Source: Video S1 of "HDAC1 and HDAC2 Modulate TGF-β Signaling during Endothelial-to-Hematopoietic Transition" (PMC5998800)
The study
The authors differentiate mouse embryonic stem cells towards blood in culture, delete the genes for the histone deacetylases HDAC1 and/or HDAC2 with tamoxifen-induced Cre, and test what this does to the step in which endothelial cells become blood cells.

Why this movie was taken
It is the undeleted control (labelled "Hdac1/2 wild type"; Hdac1/2 lox/lox cells) for a film of the double deletion. FLK1+ precursors sorted from day 3 embryoid bodies were replated in six-well plates in blood-promoting medium, and imaging began the next day on an IncuCyte Zoom. Single panel: grey is transmitted light; green is a caspase-3/7 reagent (labelled "Caspase 3/7 GFP") that marks the nuclei of apoptotic cells. The red circles are drawn on by the authors; their purpose is not stated. The printed clock runs from day 0, 0:00 to day 1, 2:00 in the last usable frame. Scale bar 200 µm; field 1.23 x 1.07 mm.

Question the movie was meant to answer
How do the number, shape and attachment of the cells change over time in control culture, and which cells, if any, turn green, when and where?

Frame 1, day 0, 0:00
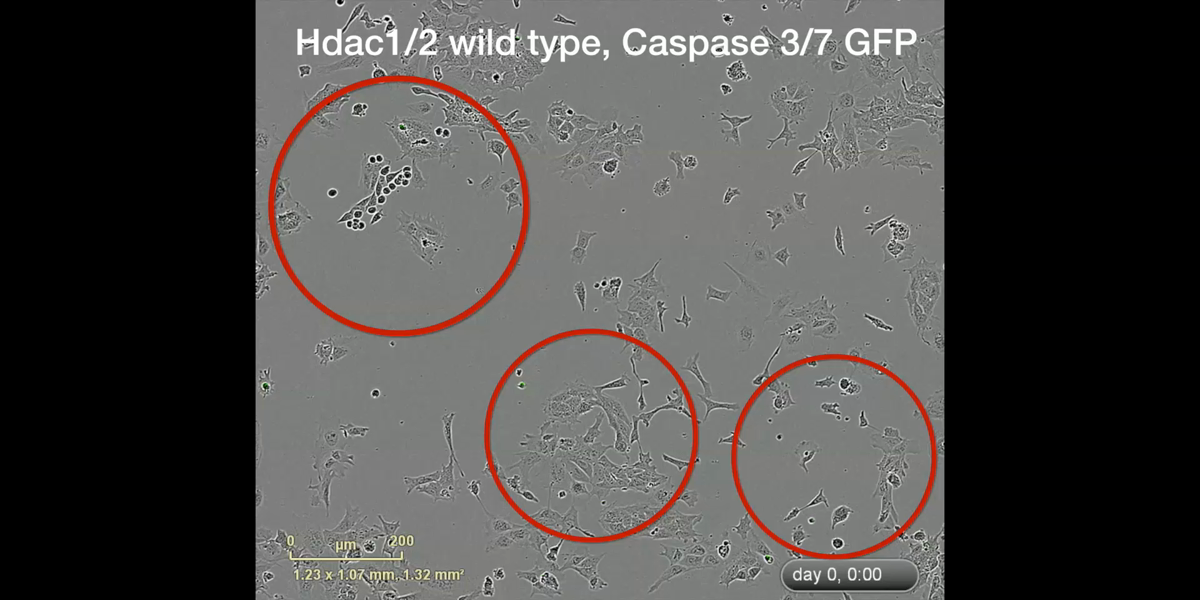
These are FLK1+ mesodermal precursors about a day after replating. In other work, such cells give rise to endothelium and smooth muscle, and part of the endothelium is haemogenic. Haemogenic cells normally start flat and adherent; RUNX1 then switches on blood genes, and its targets GFI1 and GFI1B recruit repressor complexes containing LSD1 and HDAC1/2 to silence endothelial genes. The cells round up, loosen their attachments and float off as blood progenitors. This control keeps both deacetylases, so it sets the baseline for that transition and for background death. The caspase reagent matters because a dying cell also rounds and detaches; signal appears only where active caspase-3/7 releases its DNA-binding dye.

At the start most cells are adherent: thin, spread cells form islands separated by bare substrate, with spindle-shaped and branched cells between them. Without lineage markers, endothelium and smooth muscle cannot be told apart. In the upper-left circle, one compact group of about twenty cells is already mostly round and refractile, with a few still elongated and attached. They carry no caspase signal, so they are probably emerging blood cells, though rounding for division could explain a few. Apoptosis is rare: only a few scattered spots, mostly small or isolated bodies, are positive.

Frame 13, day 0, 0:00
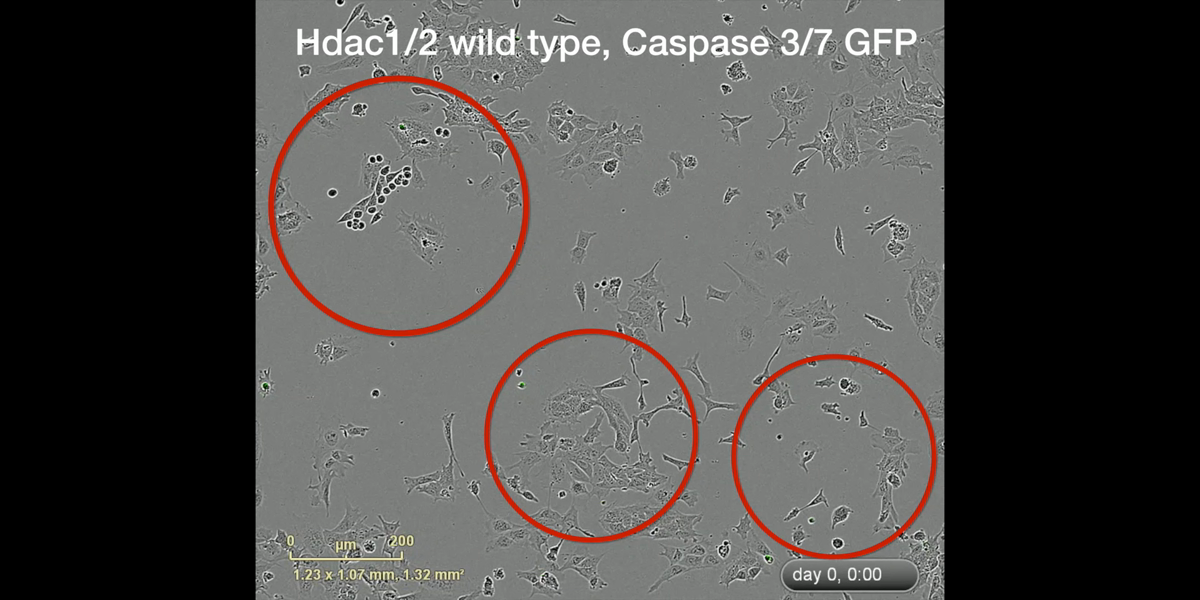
No biological time has passed: the clock still reads day 0, 0:00, and every cell keeps the same outline, position and caspase state, so this is the opening time point held on screen. The stillness therefore says nothing about how motile these cells are, how firmly they are attached or how fast they convert to blood.

The baseline stands: mostly spread, adherent cells, one compact group of round, refractile, caspase-negative cells in the upper-left circle, and only a few caspase-positive bodies. A single time point cannot show whether that group arose by several neighbouring endothelial cells rounding up or by division of a few cells that had already converted. Later frames could help separate these, because conversion should use up flat cells nearby, whereas proliferation should add round cells without that loss.

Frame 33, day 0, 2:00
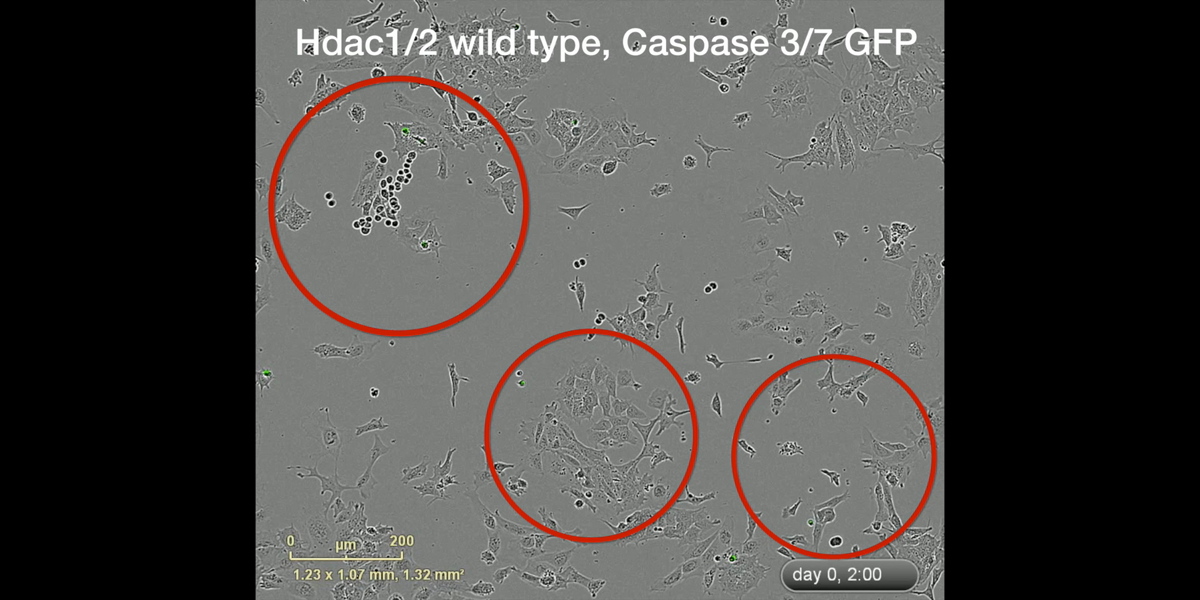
The round cell group in the upper-left circle is expanding while rounding continues within it. Over two hours it goes from about twenty round cells to just over thirty. Some of the elongated cells that had been mixed in are no longer seen as such, probably because they pulled in their extensions and rounded up, but several angular cells persist among the spheres at the lower centre. The flat cells beside the group remain, so proliferation probably explains much of the gain. In keeping with this, the lone round cell to its left is replaced by a touching pair, as after division. The round cells stay caspase-negative, which supports emerging blood cells over dying ones. They have separated slightly but remain near one another, so attachment may be loosening without dispersal.

The adherent cells are highly motile: spindle-shaped cells change position, and the lower-middle island spreads and rearranges around a new gap. Death remains sparse, with a few new caspase-positive spots in flat islands. One lies just below the round group, where a dark body on the flat cells was still negative two hours ago, as expected if that cell condensed before the reagent reported it. With two hours between time points, individual lineages cannot be followed securely.

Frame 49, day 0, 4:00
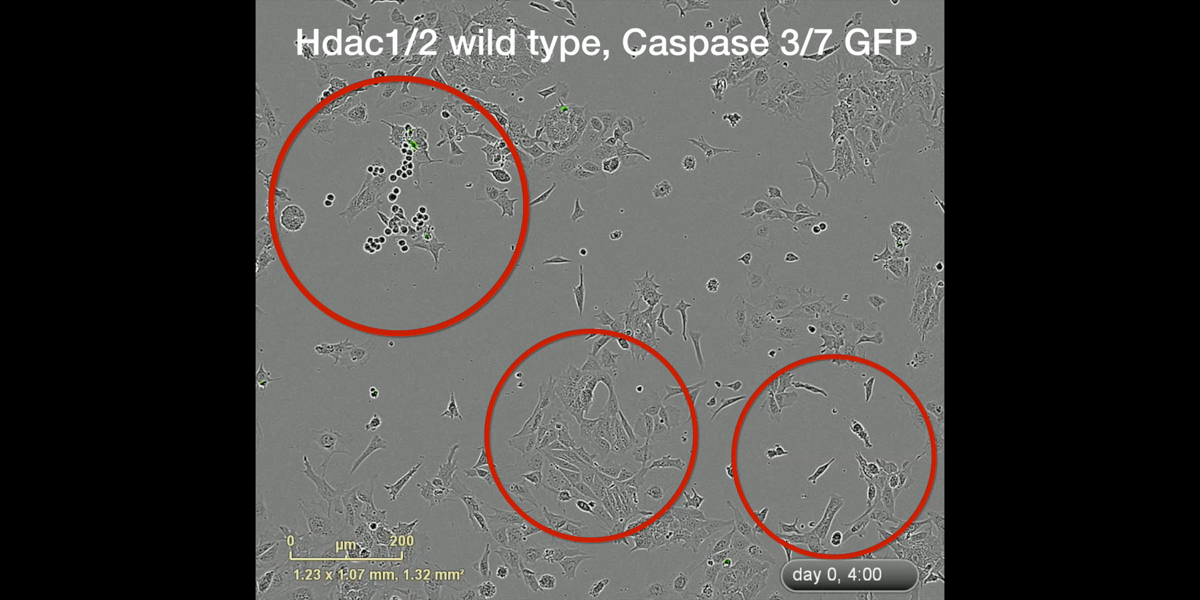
The round cells are still multiplying and now breaking up into smaller groups, as expected of cells that have weakened their adhesion to substrate and neighbours. In the upper-left circle they go from just over thirty to roughly forty, and the continuous string separates into a chain of about eleven, a grape-like cluster of eight or nine, and groups of two to six. A pair beside a flat cell becomes a cluster of four or five, which suggests division, though incoming neighbours could contribute. The separate pair at left stays a pair. A few angular or spindle-shaped cells persist at the centre, so rounding is probably still under way there.

Caspase signal remains sparse and stays with the adherent cells above and below the group. Some round cells now touch or overlie these, but most are clearly negative. Outside the circle, a small isolated clump turns faintly positive.

Elsewhere, the lower-middle island remodels into elongated cells around a sharp oval gap without producing a comparable round group. At left, a spiky patch contracts into a smooth, caspase-negative mass far larger than a single blood cell, probably a compacted colony.

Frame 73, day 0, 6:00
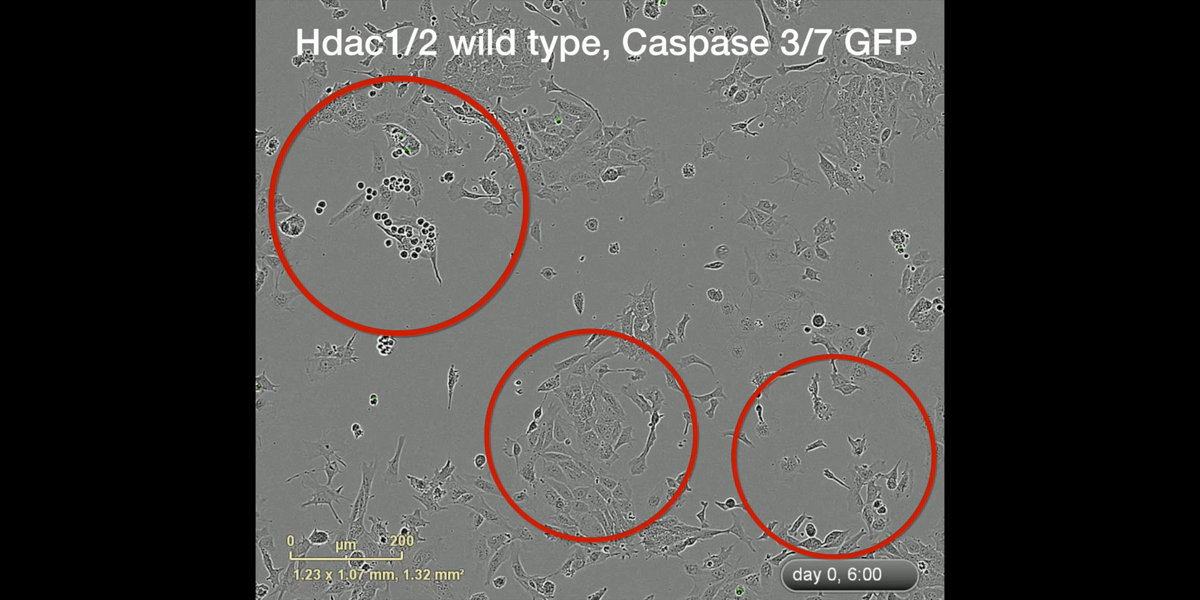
The round cells are becoming loose enough to travel, while their increase appears to slow. The grape-like cluster of about eight at the lower left of the upper-left group is gone, and a similar cluster now sits just below the circle, almost 200 µm away. It probably detached and drifted there as a unit, so these cells may hold to each other more firmly than to the dish. Including it, I count roughly 40 to 45 round cells, little more than before. The others regroup on and around flat or elongated cells, and the separate pair remains undivided.

The adherent patch above contracts into a compact mass, but caspase signal occupies only small spots in it, so death of the whole patch does not explain the contraction. Below the group the signal fades although a fragmented body still lies there on the flat cells, so a dead cell may remain attached without detectable dye. The round cells remain largely negative, and the small isolated clump outside the circle brightens.

The lower-middle island closes its oval gap while another opens to its right, still without a round group. The compacted colony at left becomes irregular again, so its rounding was not stable.

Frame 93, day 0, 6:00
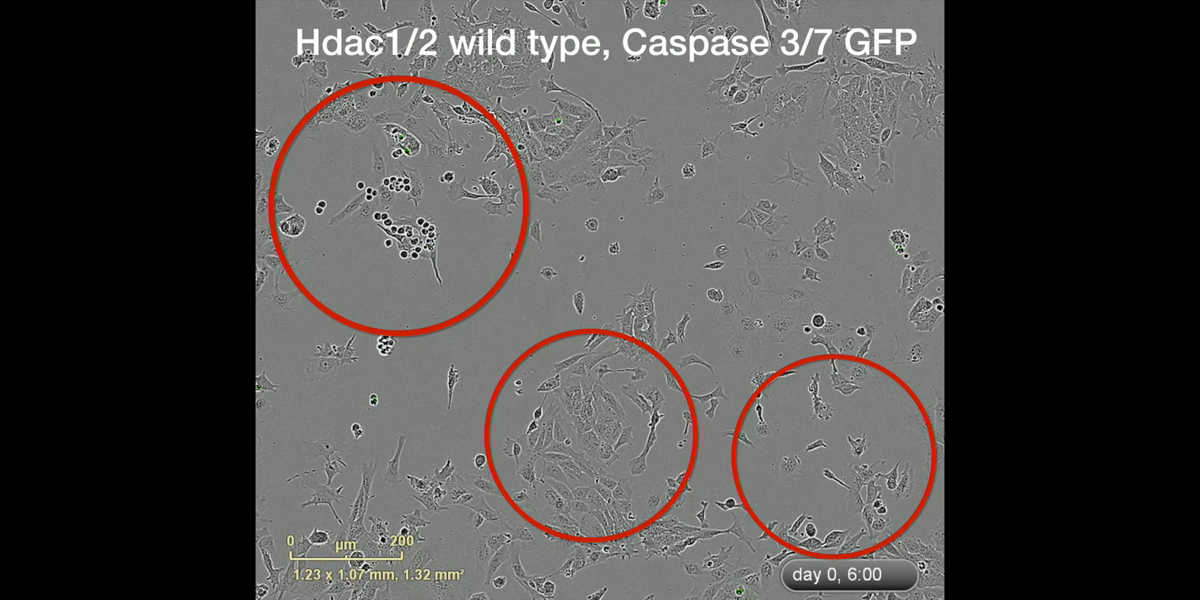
No biological time has passed: the clock still reads day 0, 6:00, and every cell keeps its outline, position and caspase state. The stillness therefore says nothing about whether the round cells have stopped dividing, or whether the cluster below the upper-left circle has settled and re-attached.

The held time point does allow a comparison of the two kinds of rounded cell. The probable blood cells are smooth, similar in size and caspase-negative, whereas the caspase-positive clump outside the circle is small and isolated. A knobbly clump near the right edge is itself negative, with faint signal only in a small body at its border, so it cannot be called dying on this evidence. Because the caspase reagent reports only cells that have already activated the enzyme, negative round cells are not proven healthy, but their rising number over the previous six hours argues against death as the main cause of rounding.

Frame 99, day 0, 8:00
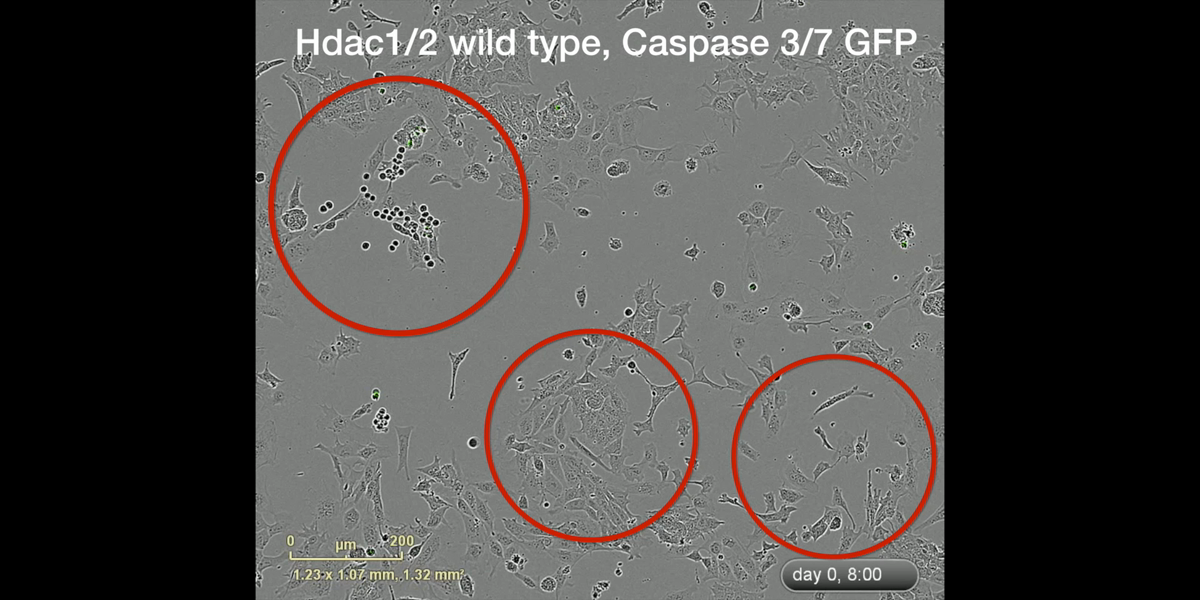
The round cells are now dispersing more than multiplying. I count roughly 45 to 50 in and near the upper-left circle, only slightly more than before. The upper cluster has strung out into a chain reaching the caspase-positive patch, while a single cell and a pair lie on bare substrate below. The cluster of about eight outside the circle has moved over 100 µm farther, still intact, so it had not firmly re-attached. This supports cohesion outlasting substrate adhesion. Flat cells remain beneath and beside the main group, including newly spread ones at its lower edge, so wholesale conversion of these neighbours is not evident.

Apoptosis stays sparse. Near the right edge, signal brightens in the small body at the border of the knobbly clump, while the clump itself stays negative; a lone round cell about 150 µm away shows faint signal. In the upper-left group most round cells remain negative, but faint signal returns at the fragmented body on the flat cells.

The lower-middle island packs into a dense, granular centre bordered by elongated cells, without releasing a comparable round group.

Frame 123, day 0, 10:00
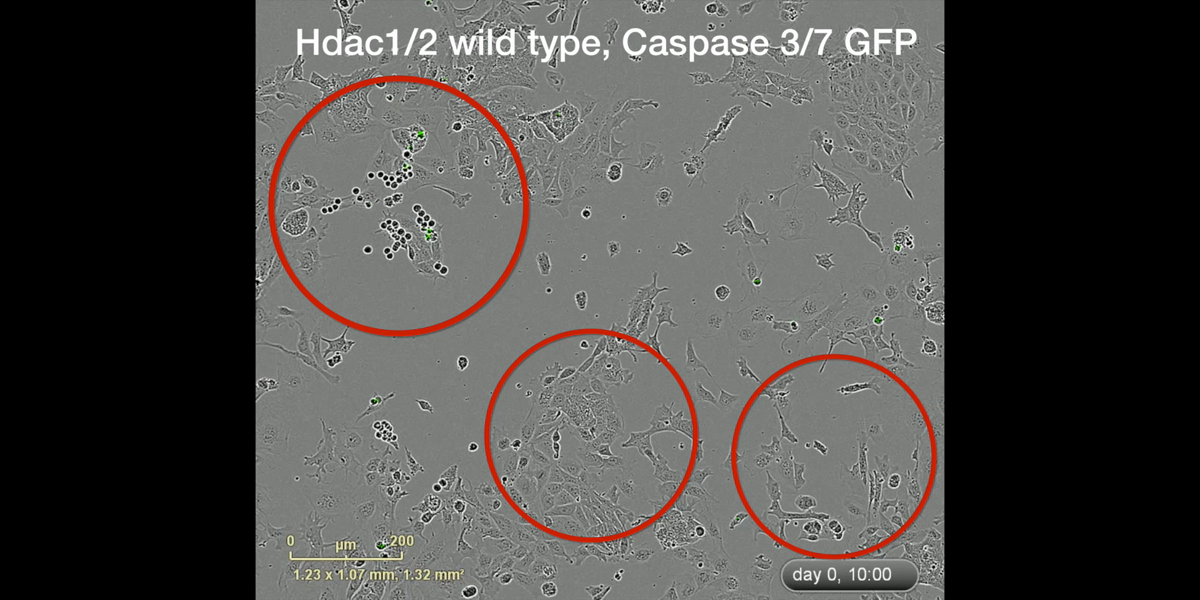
Some round cells are still dividing, but their number has levelled off at about 45 to 50, counting the travelling cluster. The isolated pair at the left of the upper-left group becomes a row of four in the same place. It was a single cell at the start and a pair by two hours, so two rounds of division are likely, roughly eight hours apart if no neighbours joined.

Caspase activity strengthens in a small knot within the right-hand part of the group, where a fragmented body has lain on the flat cells for hours; whether a round or an adherent cell died there cannot be told. Another spot lies in the upper chain, and two knobbly bodies between the chain and the lower strings look blebbed though still mostly negative. Death may therefore be touching the group itself. Most round cells remain smooth and negative.

The lower part of the group separates into two strings, but flat cells persist beneath them, so wholesale conversion still looks unlikely. Outside the circle, the travelling cluster moves only about 20 µm, stays intact and now shows about ten cells; it has slowed, without proof of re-attachment. The lower-middle island's dense centre loosens, with only a short column of rounded cells.

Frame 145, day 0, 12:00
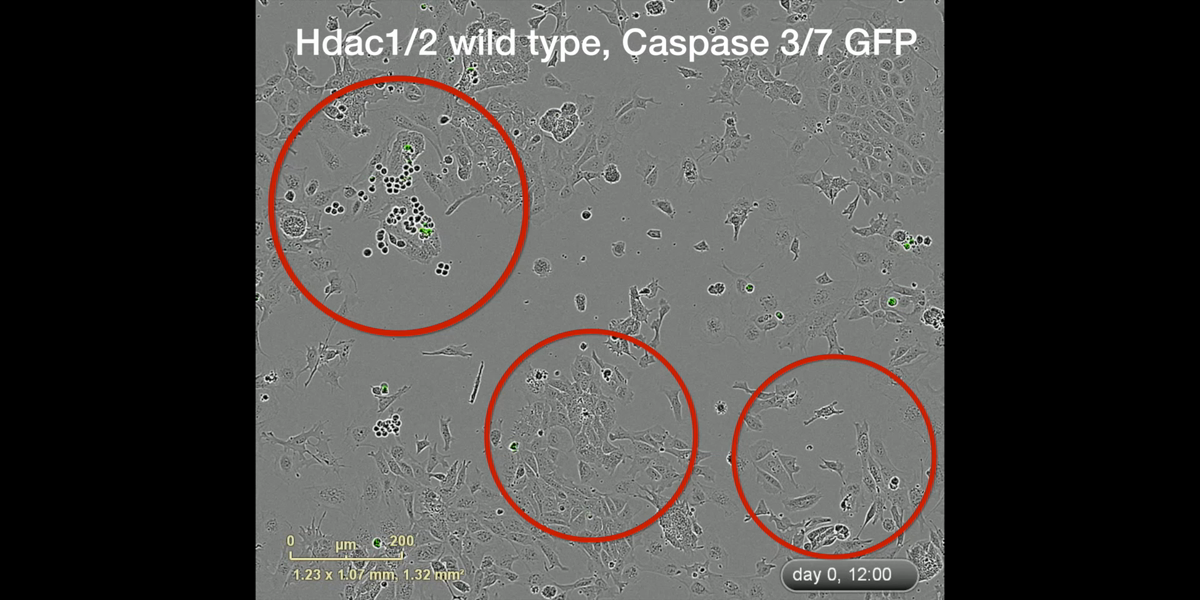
The round cells go through a burst of division. Those in the upper-left circle rise from just under 40 to nearly 60 in two hours, and with the travelling cluster the total goes from about 47 to nearly 70. Their dark profiles also shrink by about a sixth, as expected of new daughters that have not regrown. Division is clearest away from the crowd, where the pair on bare substrate below the group becomes a tight square of four. The travelling cluster gains only one or two cells, to eleven or twelve, and the row of four at left only gathers into a compact cluster, so cycles are not fully synchronous. Daughters stay touching, while two oval, still-elongated cells suggest that rounding continues at the lower edge.

Caspase activity persists in the fragmented knot within the group, yet most round cells remain negative, so division is outpacing death. The adherent patch above re-spreads around its small positive spot and edges toward the round cells. Flat cells still underlie the group. The lower-middle island gains a positive cell and a knobbly, caspase-negative clump, but still no comparable round group.

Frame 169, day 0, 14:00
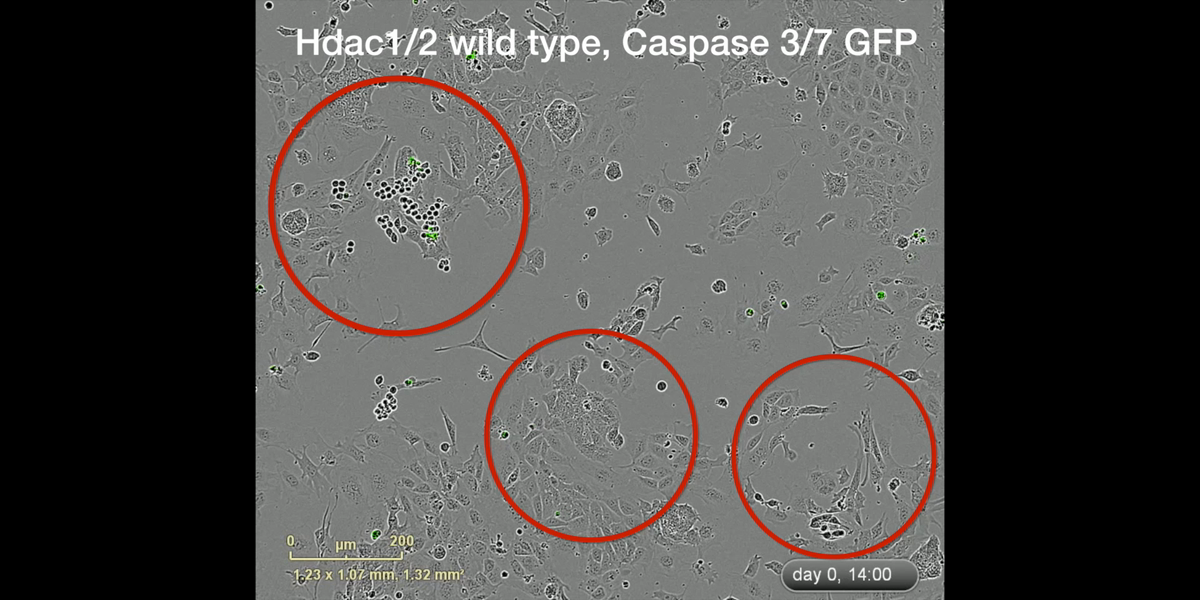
The round cells are still dividing at the edges of the upper-left group. The cluster of four at left becomes about six or seven, and the lone cell below it is replaced by a touching pair about 30 µm away, most simply its daughters. The total in the circle rises only slightly, to just over 60. The square of four does not expand and now touches the tip of the flat patch, whose edge has extended to meet it. The upper and lower strings nearly join, so adherent cells probably carry loosely attached round cells as they move.

Caspase activity stays in the two known spots. The upper one has moved some 25 µm toward the round cells together with the adherent patch it sits on, so it probably belongs to that patch rather than to an emerging cell. A faint new spot lies beside the dividing left cluster; most round cells remain negative. The travelling cluster shifts about 40 µm and loosens into a column, so it is still not firmly attached.

In the lower-right circle, a clump of elongated cells now includes several oval, refractile, caspase-negative cells, possibly a second rounding site. The lower-middle island instead compacts into a cobblestone colony.

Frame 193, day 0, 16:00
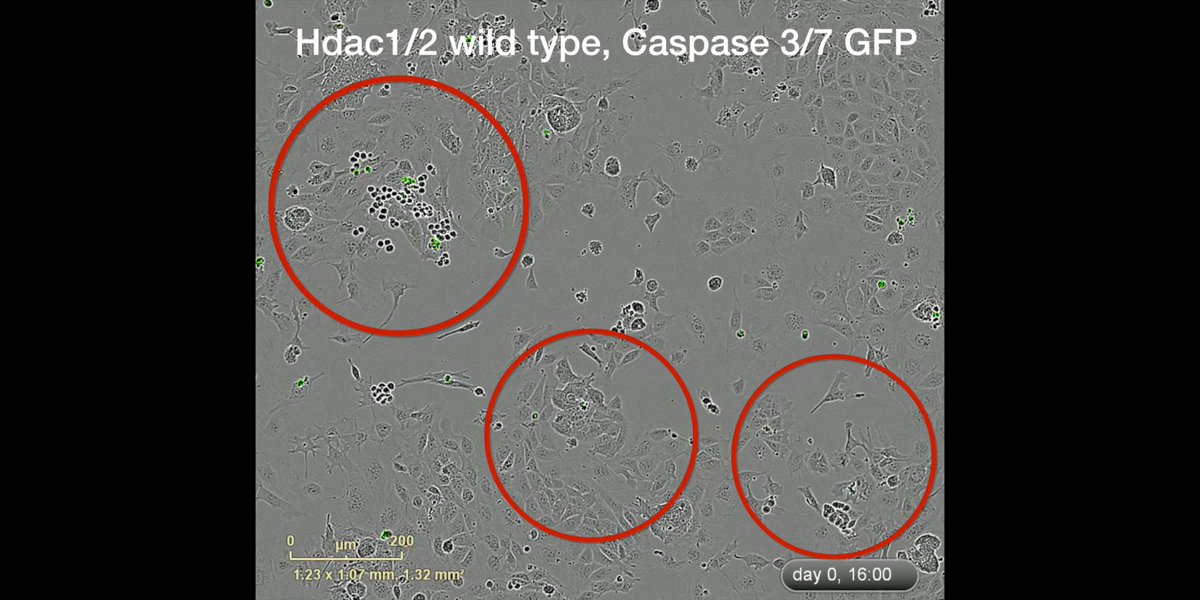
A second group of cells in the lower-right circle now looks to be making the same transition. The clump of elongated cells there has become about eight to ten plump, refractile, caspase-negative cells, with a few spindle-shaped neighbours still attached. They remain larger and less uniform than the upper-left round cells, so they may be at an earlier stage. Local rounding of attached cells fits better than settling of drifting ones, though division may contribute.

The upper-left group holds at roughly 65 to 70. Its left cluster moves about 60 µm, gains one or two cells and now contains two distinct caspase-positive spots, so some emerging cells are probably dying while most stay negative. The oval cells at the lower edge are replaced by round ones, consistent with completed rounding, yet flat cells still spread beneath the group. The travelling cluster regathers from a column into a rosette, again showing mutual cohesion. The lower-middle colony becomes lobed without releasing round cells.

